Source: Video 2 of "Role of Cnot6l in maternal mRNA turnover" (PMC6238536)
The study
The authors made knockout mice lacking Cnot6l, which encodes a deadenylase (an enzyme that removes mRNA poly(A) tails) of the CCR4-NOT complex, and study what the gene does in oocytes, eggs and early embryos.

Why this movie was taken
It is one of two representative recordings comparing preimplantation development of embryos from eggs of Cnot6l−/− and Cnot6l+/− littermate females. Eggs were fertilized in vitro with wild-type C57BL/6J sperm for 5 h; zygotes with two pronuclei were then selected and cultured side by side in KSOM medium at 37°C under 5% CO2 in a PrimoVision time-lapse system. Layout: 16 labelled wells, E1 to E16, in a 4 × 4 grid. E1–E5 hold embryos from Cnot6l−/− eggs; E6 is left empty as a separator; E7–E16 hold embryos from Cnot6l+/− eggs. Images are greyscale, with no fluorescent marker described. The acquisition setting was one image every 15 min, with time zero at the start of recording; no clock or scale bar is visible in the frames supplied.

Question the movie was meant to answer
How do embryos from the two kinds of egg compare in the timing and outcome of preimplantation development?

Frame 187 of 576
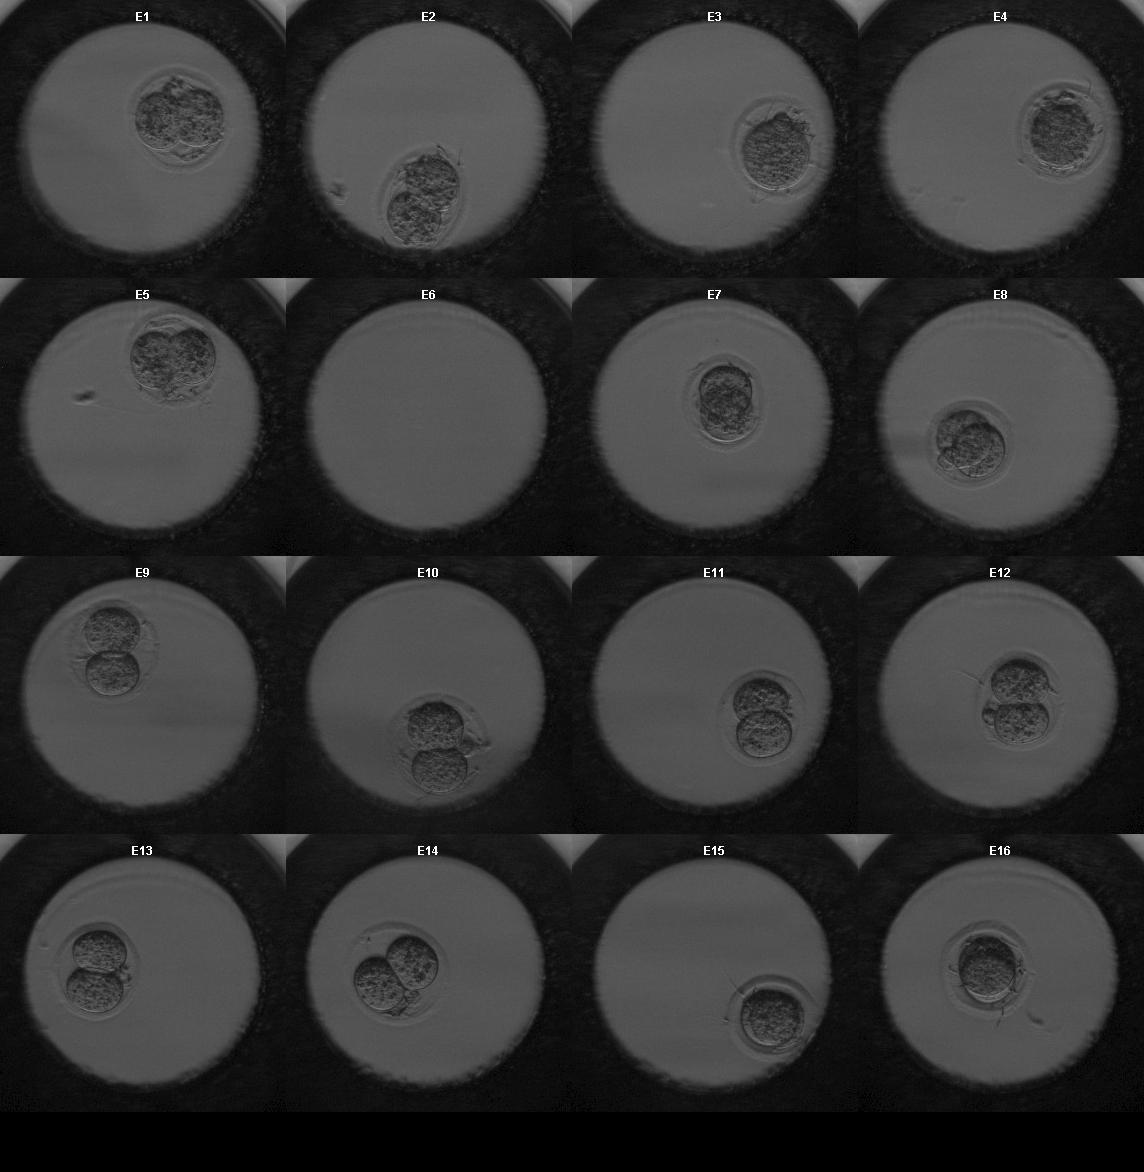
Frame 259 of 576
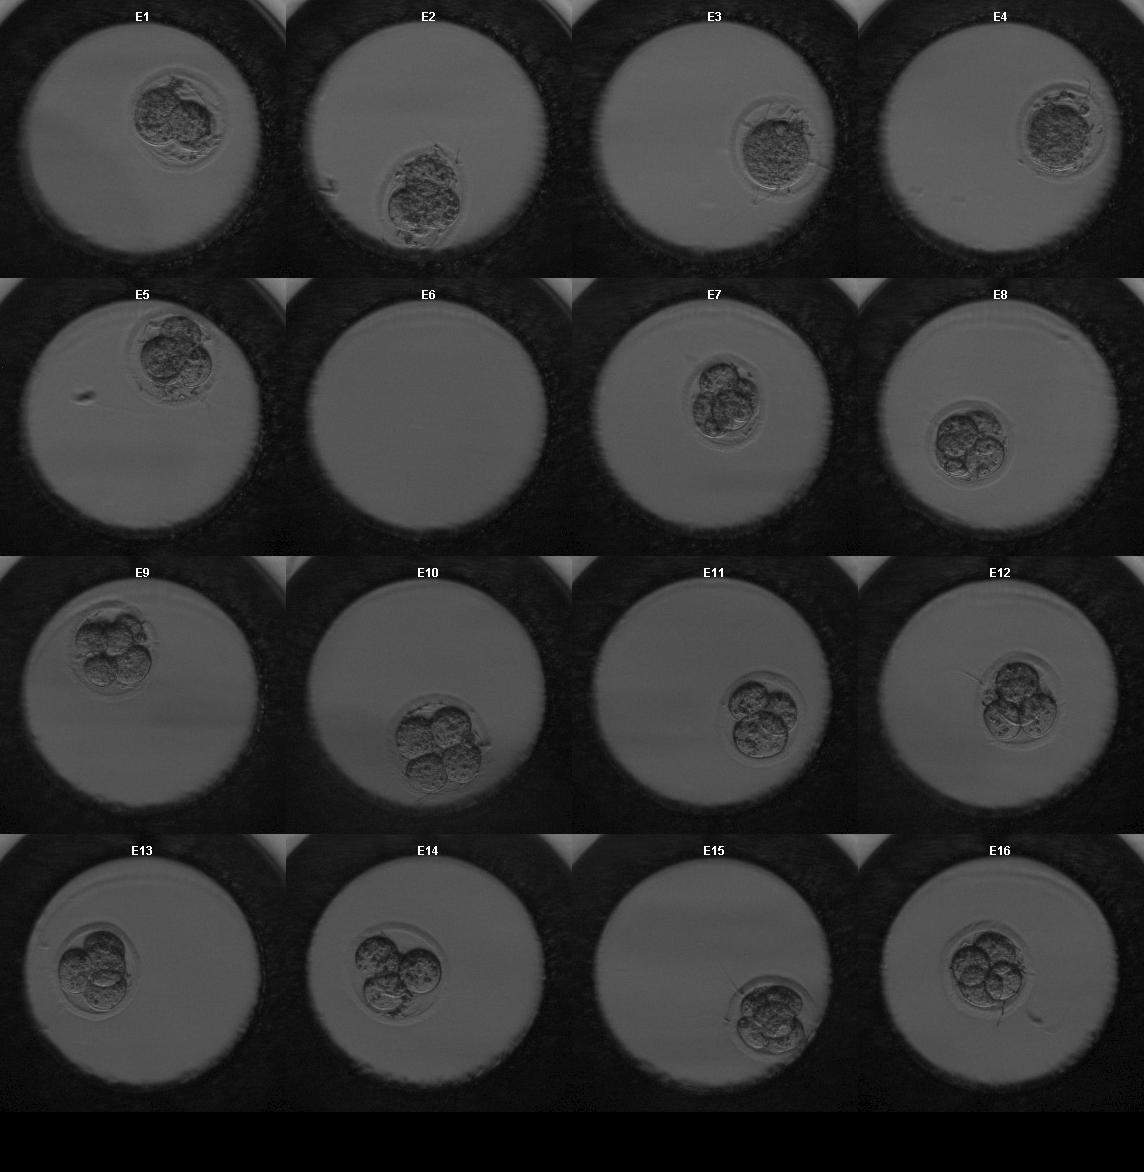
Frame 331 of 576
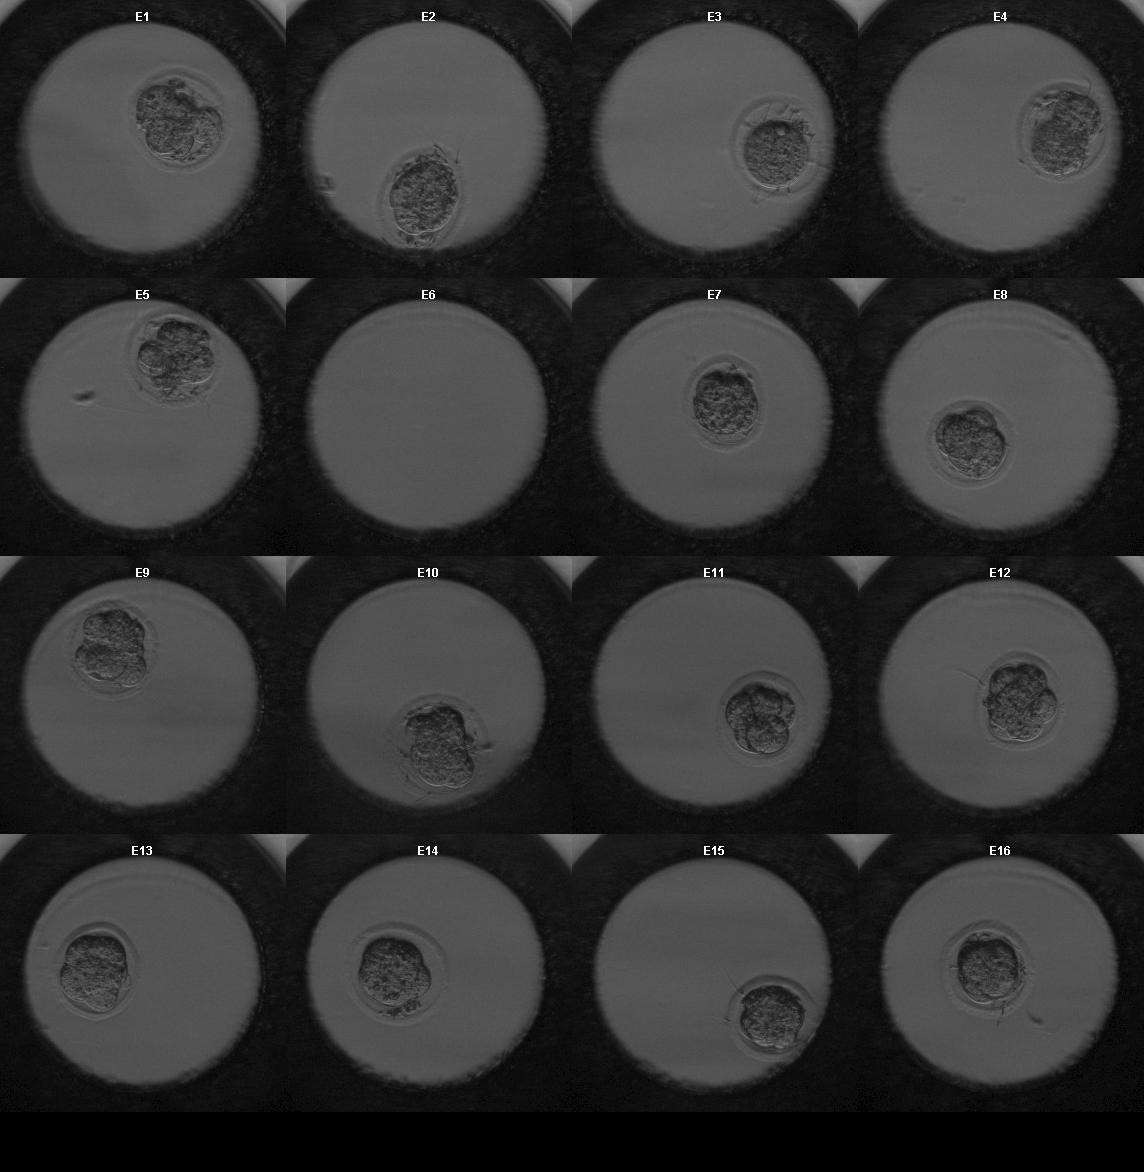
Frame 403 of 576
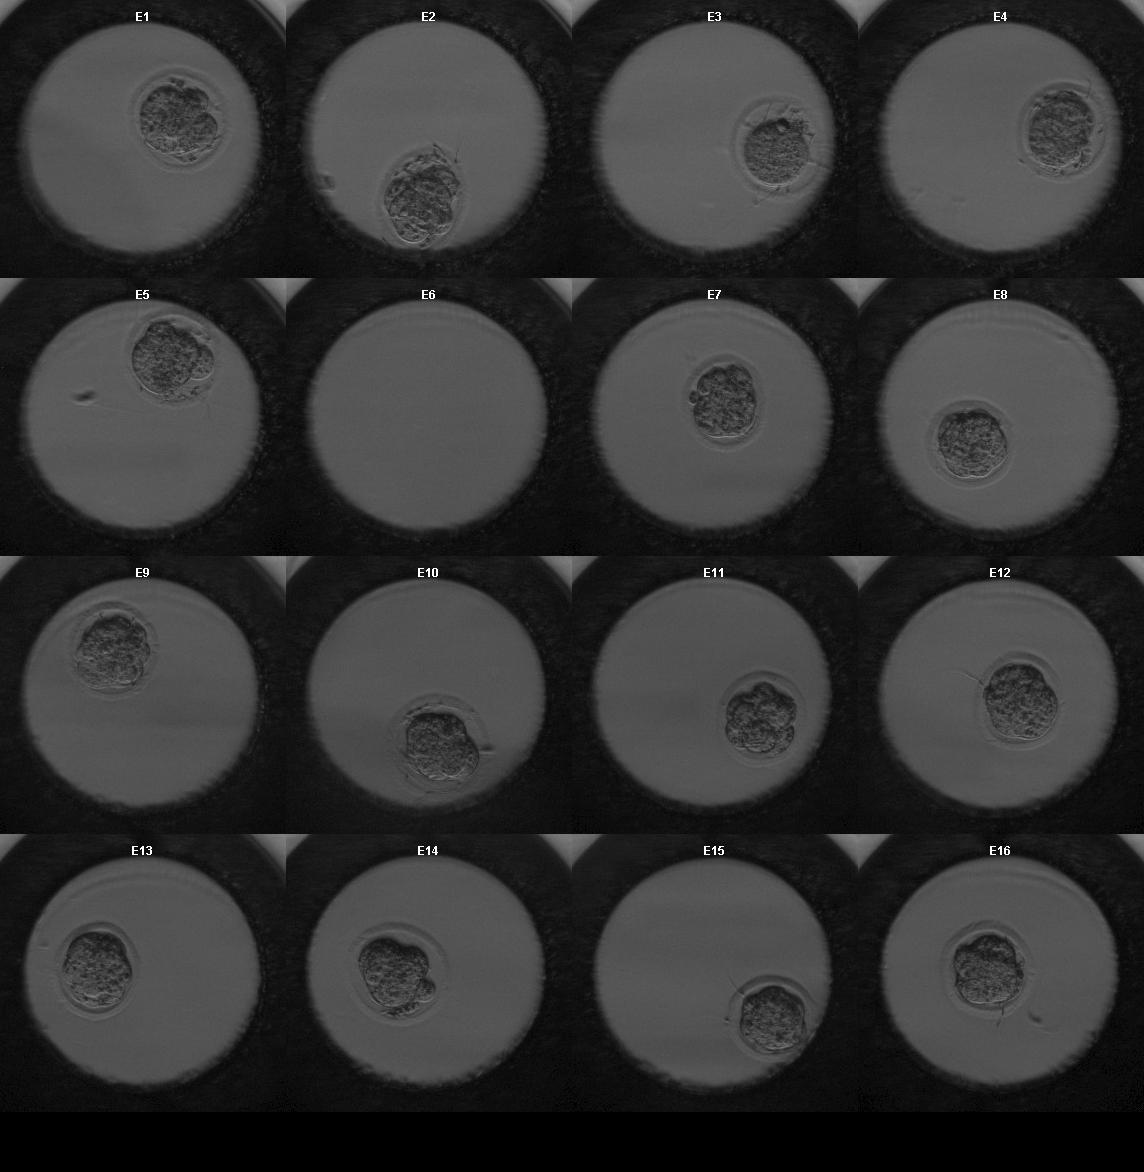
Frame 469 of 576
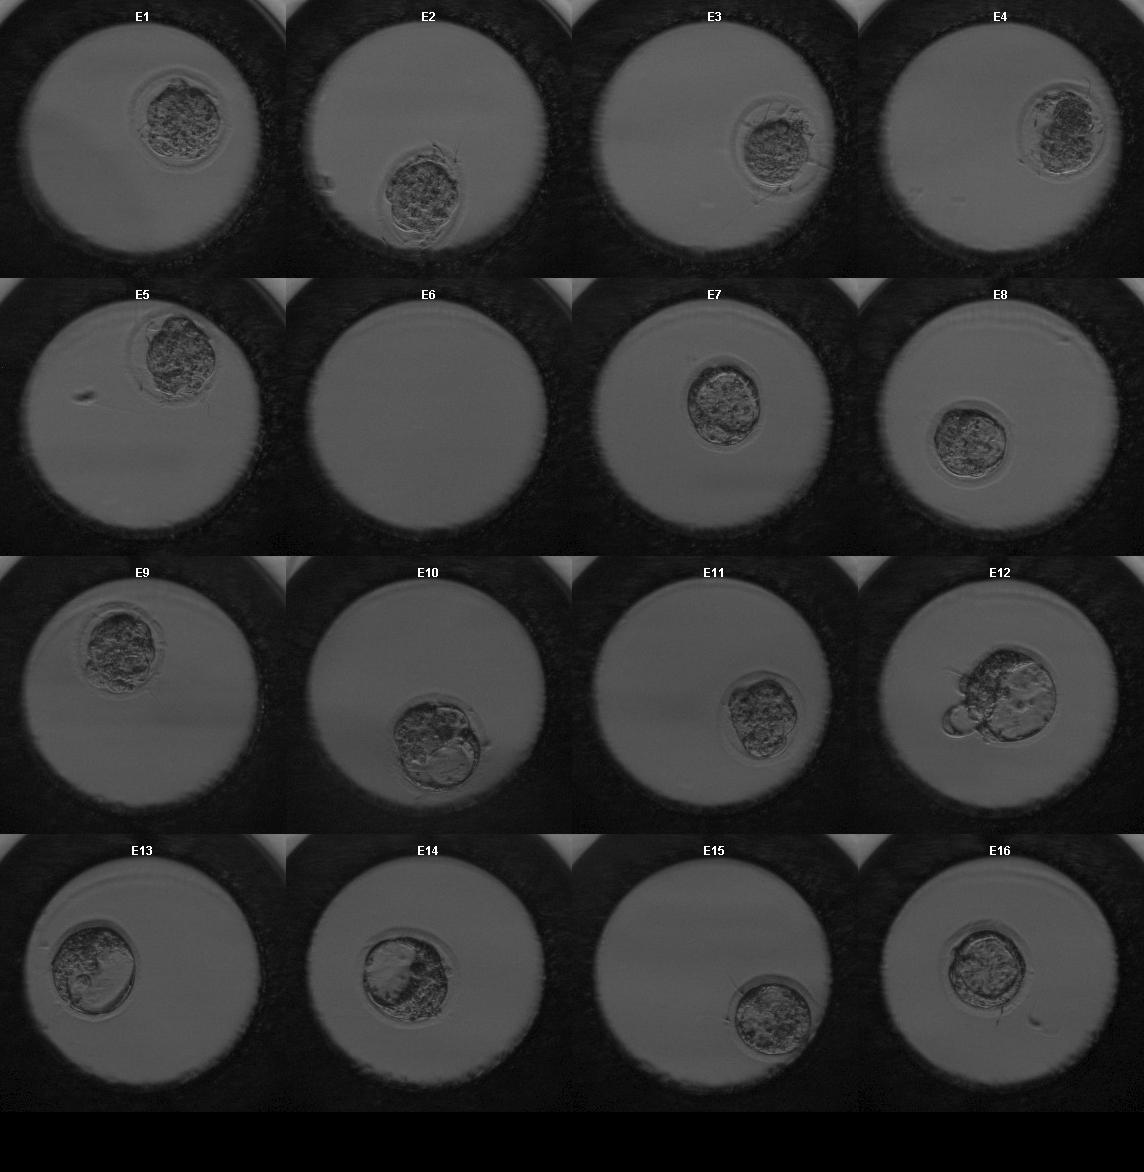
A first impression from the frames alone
Knockout-derived embryos also lose time between second cleavage and cavitation, not only at early cleavages. Frames, using the noted times at 15 min per frame: the interval from second cleavage to first clear or probable cavity is about 72 h in E5 (57 to 129 h), 80 h in E2 (50 to 130 h) and 72 h in E1 (72 to 143.5 h). It is about 56–64 h in E7, E10, E12, E13 and E16, although E9 takes about 74 h and overlaps. E2 is on time at four cells and compact by 82.5 h, so nearly all its delay falls in the morula. E1 does not catch up. Inference: an egg-derived defect may have a persisting effect after genome activation, through low cell number, delayed polarity or pumping, or lineage-gene expression. A purely early delay predicts equal later intervals.

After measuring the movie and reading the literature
Knockout-egg embryos keep losing time until blastocyst cavity
In both of the paper's movies, the five mouse embryos from Cnot6l-lacking eggs that formed a blastocyst cavity (5 of 11) took longer from four cells to that cavity than nearly all of the 18 control embryos that did so, a delay that can already be read from the paper's own timing graph.

Limits first. The automatic cavity measure does not confirm the effect in Video 2 (16 of 27 knockout-het pairs, p = 0.36), so that movie rests on scoring by eye. Only 5 of 11 knockout-egg embryos cavitate, against 18 of 19 hets, and genotype is tied to well order. No mechanism can be tested on unmarked film.

The finding says that embryos from Cnot6l-/- eggs go on losing time after their early divisions. I cropped all 30 embryos of both movies, shuffled identities and scored cleavages and first cavity before opening the key; some frames were refined later with it known.

By eye the observation holds. From four cells to first cavity, Video 2 knockout-egg embryos need 267, 276 and 306 frames and nine hets 218-279; knockout is slower in 25 of 27 pairs, with het E9 the exception. In Video 1 the two need 248 and 255 and nine hets 197-240: 18 of 18 pairs. Stratified p = 0.0007. The automatic measure agrees in Video 1.

Where is the time lost? First cleavage and four-to-five cells show no difference, and Video 1 shows none from two to four cells. A re-shuffled scoring of the fourth cleavage finds extra time on both sides of it: before, in 33 of 42 pairs (p = 0.028); after, in 41 of 42 (p = 0.0003), although one knockout embryo exceeds a het by a single frame. This is exploratory.

Two details need correcting. E5's cavity opens near frame 505, not 516. The hours are probably about 1.5-fold too long, because het frames match Fig 2C at 10.2 minutes per frame plus 5.3 h.

The paper already plots the result. In Fig 2C, from 95 and 133 zygotes, the gap widens from 6.5 h at four cells to 15.2 h at early blastocyst. The text speaks only of a small but significant early delay. The finding is right and under-described, not new.

The likeliest cause, by inference, is a general loss of competence that slows several steps, since Fig 2C intervals are stretched almost proportionally (1.17, 1.14, 1.25). A defect weighted to the morula is possible. The first reader's case against a purely early delay is supported; delayed polarity, pumping and lineage genes are untested. Progressive delay is known for another maternal gene, Setdb1, whose embryos never reach blastocyst (PMC4829257).

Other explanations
1. Stage-weighted morula/cavitation defect (about 18%). For: fourth cleavage->cavity longer in 41 of 42 pairs; E2 loses most time there (164 vs het median 93.5). Against: the fourth cycle itself is also longer in 33 of 42 pairs; Fig 2C is near proportional; E5 of Video 2 (109) barely exceeds het E10 (108).
2. Early delay only, later intervals equal (under 5%). Against: both movies by eye, and Fig 2C.
3. Scoring or orientation artefact (about 7%). For: automatic measure gives no difference in Video 2 (16 of 27 pairs, p = 0.36). Against: 18 of 18 in Video 1 by eye and by automatic measure; no earlier cavity in E2, E5 or E1 in close series of 2-3 frames spanning their onset; pooled Fig 2C agrees.
4. Egg batch, debris or well position (about 10%). Knockout wells come first in both grids. Against: the three row-2 hets next to them are ordinary (238, 240, 197), though three is few; the paper used littermates, one male, one incubator and five repeats.
5. Slow embryos slow throughout whatever the genotype: within hets early time does not predict a longer later interval (rho -0.56 and -0.14, not significant).
6. Survivor selection: only 5 of 11 are measured; the direction of any bias is unknown.

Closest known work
PMC6238536 (source, opened): same experiment; the growing gap is plotted, not stated. New here is only the per-embryo interval count and the split around the fourth cleavage. PMC4829257 (maternal Setdb1, opened): maternal-effect embryos with impaired cell cycle and 'progressive delays', shown by stage counts; none reach blastocyst, so cavitation timing is not covered. PMC10617601 (CNOT7/8 oocyte knockout, opened): about 80% do not reach two cells; cites Cnot6l knockouts as fertile with reduced oocyte developmental ability. PMC7865253 (Cnot6l-/- oocyte RNA, keyword passages): no preimplantation timing in the passages returned. Sha et al. 2018 on Cnot6l did not come up in the search and was not read.

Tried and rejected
Automatic cavity onset: agrees in Video 1, fails to separate groups in Video 2 (16 of 27 pairs); not used for timing. Repeated or spliced frames: no near-identical neighbours in either movie (minimum frame difference 1.6). First partial look at fourth cleavage replaced by re-shuffled scoring of all 23. Early versus late interval within hets: not significant. Hours at 15 min/frame: doubtful. Not possible here: staining, cell counts, further litters, randomised wells.

